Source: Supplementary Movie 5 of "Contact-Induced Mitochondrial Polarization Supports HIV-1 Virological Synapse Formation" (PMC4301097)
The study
The authors mix HIV-1-infected human CD4 T cells with uninfected CD4 T cells and use fixed and live imaging to study how the inside of the infected cell is organised in relation to cell-cell contact.

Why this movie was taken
It is a live recording with primary cells rather than the Jurkat line. Primary CD4 T cells infected with a Gag-GFP reporter virus (green, viral structural protein Gag) and stained with MitoTracker (red, mitochondria) are mixed with unlabelled, uninfected CD4 T cells from the same source. Overlap of green and red looks yellow. No drug is mentioned. Each image is a maximum intensity projection through depth, recorded every 2 min. The legend gives 28 min; the printed clock ends at 30 min. An opening frame is labelled 'Mitochondria'. Grey outlines are drawn on the frames; the legend does not explain them. Scale bar 5 µm.

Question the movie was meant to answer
Where are mitochondria and Gag in the infected cell over time, and does their distribution change in relation to contact with the other cell?

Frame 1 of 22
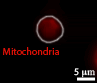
An HIV-1-infected primary CD4 T cell can pass virus directly to an uninfected neighbour through a virological synapse. In other work, Env on the infected cell binds CD4 on the target, adhesion molecules stabilise the contact, and Gag gathers at the touching membrane, where new virions bud. This polarisation depends on actin and microtubules. T cells are mostly nucleus, so their mitochondria are squeezed into a thin cytoplasmic rim and a pocket usually near the microtubule-organising centre. In immune synapses and migrating T cells, mitochondria relocate along microtubules, supplying ATP and buffering calcium locally. The experiment asks whether the infected cell similarly moves its mitochondria, along with Gag-GFP, toward a contact.

At this opening frame the outlined cell is rounded and about 7–8 µm across, as expected for a small T cell without an obvious leading edge or uropod. MitoTracker shows its mitochondria spread through much of the cell but modestly denser on one upper flank, and sparse at the opposite pole, so some asymmetry already exists. Projection through depth hides whether they lie above or beside the nucleus. A second MitoTracker-positive cell probably sits at the field's edge. No contact is evident, although an unlabelled target would be invisible here, and this mitochondria-labelled frame cannot establish where Gag is.

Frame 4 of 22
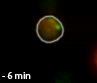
The outlined cell is making Gag and has already gathered some of it on one side, with no partner cell visible. Gag-GFP fills the cell dimly, as expected for newly made protein in the cytosol, and forms one bright spot just inside the cell margin. In other work, myristoylated Gag binds PI(4,5)P2 at the plasma membrane and multimerises there, so the spot is probably a cluster of assembly sites. A patch left by an earlier contact, or Gag in an internal compartment, would look similar.

The spot lies beside the mitochondria-rich flank but is mostly Gag alone. The wider overlap probably reflects cytosolic Gag projected over mitochondria, not Gag inside them. This asymmetry could be an existing polarity axis, a starting point for judging any later reorientation.

The cell itself has not changed, because these views appear to show one moment in separate and merged channels. The clock reads −6 min, so zero probably marks contact.

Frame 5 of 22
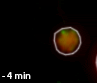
The infected cell has moved about 6 µm in 2 min, most of a cell diameter, closing much of the gap to the MitoTracker-positive neighbour, which hardly shifts, so stage drift is unlikely. About 3 µm/min is within reach of T-cell crawling, but the cell stays round with no clear leading edge or uropod, so passive rolling is also possible.

The Gag cluster has swung from the flank to the far side, now trailing the movement and facing away from the neighbour. In other work, Gag collects at the uropod of polarised T cells, so rearward transport by cortical actin flow is one explanation; rotation of the whole cell, or a different patch coming into prominence, is another.

The mitochondria now span the cell's middle and do not follow the Gag spot, so the shared axis I suggested earlier looks less stable. Brighter MitoTracker could reflect changed focal depth. The cells remain apart, so none of this requires contact.

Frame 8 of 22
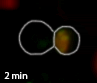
The infected cell has met its target and, within 2 min of contact, both its mitochondria and its Gag have shifted to the side facing it. The outlined target arrives from the side opposite the labelled neighbour and does the moving, closing about 2.6 µm in the last 2 min while the infected cell stays put; their outlines flatten along a broad interface. At contact the target-facing half holds about 40% of the MitoTracker signal, since mitochondria still span the cell. By 2 min it holds about 77%, and the far half, probably nucleus, is almost empty. Gag moves just as far, from about 46 to 79%, in line with other work on this synapse (PMC3848349), but it blurs over the mitochondria instead of lining the contact, so cytosolic Gag may simply follow the cytoplasm.

Microtubule-based transport, with the organising centre turning as in immune synapses, could do this. Rotation is a strong rival, because the Gag spot was already swinging round the margin in one direction before the target touched. A turn within the image plane could not make a central mass lopsided, though; the cell would have to tip.

A faint Gag patch lies inside the target, but a fainter one was there before contact, so it does not show transfer.

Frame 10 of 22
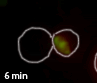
The infected cell keeps its mitochondria on the side facing the target through 6 min, and Gag now reaches the contact too. At 4 min the brightest Gag lies on the edge of the mitochondrial mass away from the target. By 6 min one Gag patch abuts the interface, with others near the cell centre and its lower margin. This could be early assembly at the synapse, but existing Gag carried there would look the same.

The mitochondria-poor zone, probably nucleus, tilts one way and then the other, so the cell's contents rock while mitochondria stay beside the contact. That fits a pole anchored there, perhaps by the organising centre, better than free rotation, though rotation still could have placed it.

The cells stay attached although their interface narrows. MitoTracker also dims in the neighbouring cell, so the weaker signal need not mean mitochondrial loss or depolarisation. The target's faint Gag haze disappears, giving no support for transfer.

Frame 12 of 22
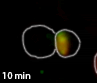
The conjugate tightens and the infected cell's interior settles into line with the contact. Between 6 and 8 min the interface broadens, and the mitochondrial mass swings from oblique to parallel with it, packing the target-facing half and leaving the far half, probably nucleus, nearly empty. This arrangement hardly changes by 10 min, which suggests a stabilised axis, perhaps held by a docked organising centre and adhesion, although neither is labelled.

The Gag patches turn along with the mitochondria, so much of their movement could be rotation of the cell or its contents rather than separate transport. Gag is now strongest toward one end of the mitochondrial mass, with a Gag-only cap near the contact's shoulder, rather than concentrated along the interface. MitoTracker brightens again, arguing against lasting depolarisation at 6 min.

At 10 min a faint, compact Gag patch returns on the target side of the contact. MitoTracker, equally bright in the infected cell, shows no matching haze, so plain blur fits poorly. A Gag-bearing protrusion over the target, a floating particle, the target's own signal or transfer could explain it, and it must outlast the contact to count as transfer.

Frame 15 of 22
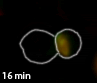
The infected cell holds its mitochondria beside the synapse for another 6 min while the target keeps reshaping. The target changes from round to angular, tapering away from the contact by 16 min, so its cortex is probably active, yet the cells stay joined. At 14 min the interface tilts and the mitochondrial mass tilts further, its lower end swinging away from the contact; by 16 min both have largely swung back. Mitochondria thus rock around a contact-facing position, as a flexible microtubule tether or rotation of the whole adherent cell would allow. The axis is less rigid than I suggested at 10 min.

Gag patches swing with the mitochondria, and a Gag-rich area remains at the contact's upper shoulder, without a continuous band along the interface. The target-side Gag haze changes shape and place, vanishing at 14 min while a MitoTracker haze appears there. At 12 and 16 min it lies only across the contact, with almost none round the rest of the infected cell, so plain blur explains it poorly. An infected-cell edge overlapping the target would fit, and its disappearance for one frame does not suggest stable transfer. Swings in brightness cannot be read as Gag loss or depolarisation.

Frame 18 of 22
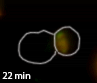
The infected cell keeps its mitochondria at the synapse more than 20 min after contact, so this looks like a sustained arrangement, not a brief response to touch. The mitochondrial mass still rocks, tilting one way at 18 min and back by 22 min, but about 80% of the MitoTracker signal stays in the target-facing half. A flexible microtubule tether, or contact geometry restraining the whole cell, could do this.

Gag becomes more distinct from the mitochondria: its bright area overlaps their upper end at 18 min, and by 22 min a Gag-rich patch sits at the contact's upper shoulder. This may mark assembly near the synapse's edge, though a turn of the cell could simply have exposed an existing patch.

The target loses its pointed rear by 18 min and shows a small bulge near the contact at 22 min, perhaps from cortical activity, without detaching. Its faint Gag haze has now lasted four frames. It reaches about 3 µm past the infected cell on the contact side only, and by 22 min a weaker MitoTracker haze lies close to the interface too. An infected-cell edge or protrusion overlapping the target fits this better than plain blur; transfer remains possible but unproven.

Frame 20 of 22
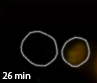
The infected cell has let go of its target, and its mitochondria lose their contact-facing arrangement within the same 2 min. At 24 min the target tapers toward a narrower interface, which probably shows tension and partial loss of adhesion, yet about 80% of the MitoTracker signal still lies in the contact-side half. By 26 min both cells are round with a gap of about 1 µm. The infected cell does most of the moving, roughly 3–4 µm toward its MitoTracker-positive neighbour, by crawling, recoil or drift.

Its mitochondria now run obliquely across the middle and far side, with only about 42% of the signal in the half facing the target and its upper flank nearly empty. This loss of polarity on separation supports the idea that contact held it, whether by a microtubule anchor that was released or by adhesion that had kept the whole cell from rotating. Two companion recordings of other pairs show the same drop in the first frame after separation.

The Gag-rich shoulder patch is gone and weaker Gag lies low in the cell, so it was redistributed, rotated away or left focus. The target's Gag haze, strong at 24 min, fades almost to background as the infected cell leaves, which favours a part of the infected cell that overlapped the target and withdrew over lasting transfer.

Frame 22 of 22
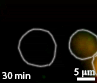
The infected cell stays separated from its former target and its mitochondria no longer point that way, so polarity is not regained after release. The gap widens from about 1 to 2 to more than 3 µm by 30 min. Early on the target does most of the retreating, then the infected cell moves roughly 2 µm toward its labelled neighbour. At 28 min the mitochondria and Gag lie diffusely around the cell's middle; by 30 min they fill much of the cell, sparsest beside the old target. This fits a contact-dependent anchor being lost, although rotation remains possible.

The infected cell now appears to touch the neighbour, and MitoTracker is slightly denser on that side. That could be new polarisation, but one frame and glow from the brighter neighbour leave it unproven. The neighbour also carries Gag signal, so it is probably infected; in other work, infected cells lose surface CD4, making them poorer targets. A faint Gag-rich area lies elsewhere, on the upper flank.

The target shows no persistent Gag, so detectable transfer is unsupported, though a few virions could be missed.

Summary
HIV-1 can spread when an infected T cell adheres to a target and directs Gag assembly toward the contact. In other work this involves Env–CD4 binding, adhesion molecules, actin and microtubules, none of which is labelled here. Before contact (−6 to −4 min), the round infected cell already carried a Gag cluster at its margin, and by −4 min its mitochondria spread across its middle. The target touched it at 0 min. By 2 min the share of MitoTracker signal in the contact-side half rose from about 40% to 77%, leaving the far half, probably nucleus, nearly empty. Gag rose with it, from about 46% to 79%. Both stayed on that side through 24 min, rocking but never leaving it, with Gag patches near the interface from 6 min and a Gag-rich area toward the upper shoulder at 10–22 min. By 26 min the cells had separated and the contact-side share of mitochondria was back to about 42%. By 30 min they filled much of the cell, sparsest beside the old target. Organelle transport and rotation or tipping of the whole cell both remain possible causes.

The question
The movie answers where, but only partly why. Mitochondria are broadly spread before contact (frames 5–7), occupy the target-facing half during it (frames 8–19, about 70–90% of the signal) and lose that bias after release (frames 20–22), so their polarity tracks contact. Companion recordings agree: two other pairs polarise during sustained contact and lose it on separation, while an infected cell touched only briefly stays near 50%. In other work, mitochondria and Gag co-polarise within minutes and need Env, CD4 and LFA-1–ICAM contact (PMC3848349). Here Gag shifts as fast as mitochondria, but it was clustered beforehand, overlaps them in projection and may partly mark cytoplasm, so new assembly at the synapse is not shown. A faint Gag haze crosses to the target side in many contact frames. It is too one-sided for plain blur, but a faint patch predates contact and almost nothing remains after release, so lasting transfer is unsupported. Depth projection without nuclear or microtubule markers cannot separate transport from rotation.

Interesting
First, mitochondrial polarity was lost within the same 2 min interval as detachment, here and in two companion pairs. Contact may continuously maintain the axis, or polarity loss may trigger release. I am fairly sure of the timing, unsure of the order. LFA-1 engagement alone can recruit the microtubule-organising centre in infected cells (PMC5068534), so loss of adhesion could release it. Faster volumetric imaging with nuclear and centrosome labels, with and without nocodazole, would test this and rotation.

Second, Gag favoured the contact's shoulder over its full width. Assembly may occur at the synapse edge, or an older patch may have been carried there. Confidence is moderate to low. Photoconvertible Gag with Env and membrane labels, viewed face-on, could distinguish old from new.

Third, the faint Gag haze lay only on the target side of the contact and largely vanished as the cells parted. An infected-cell edge or protrusion may overlap the target during contact and withdraw with the infected cell; a drifting particle or the target's own signal could contribute. Confidence is low, because the signal is close to background and absent in some contact frames. Membrane labels in both cells, full depth stacks and a sensitive viral fusion assay across many pairs would tell overlap from transfer.

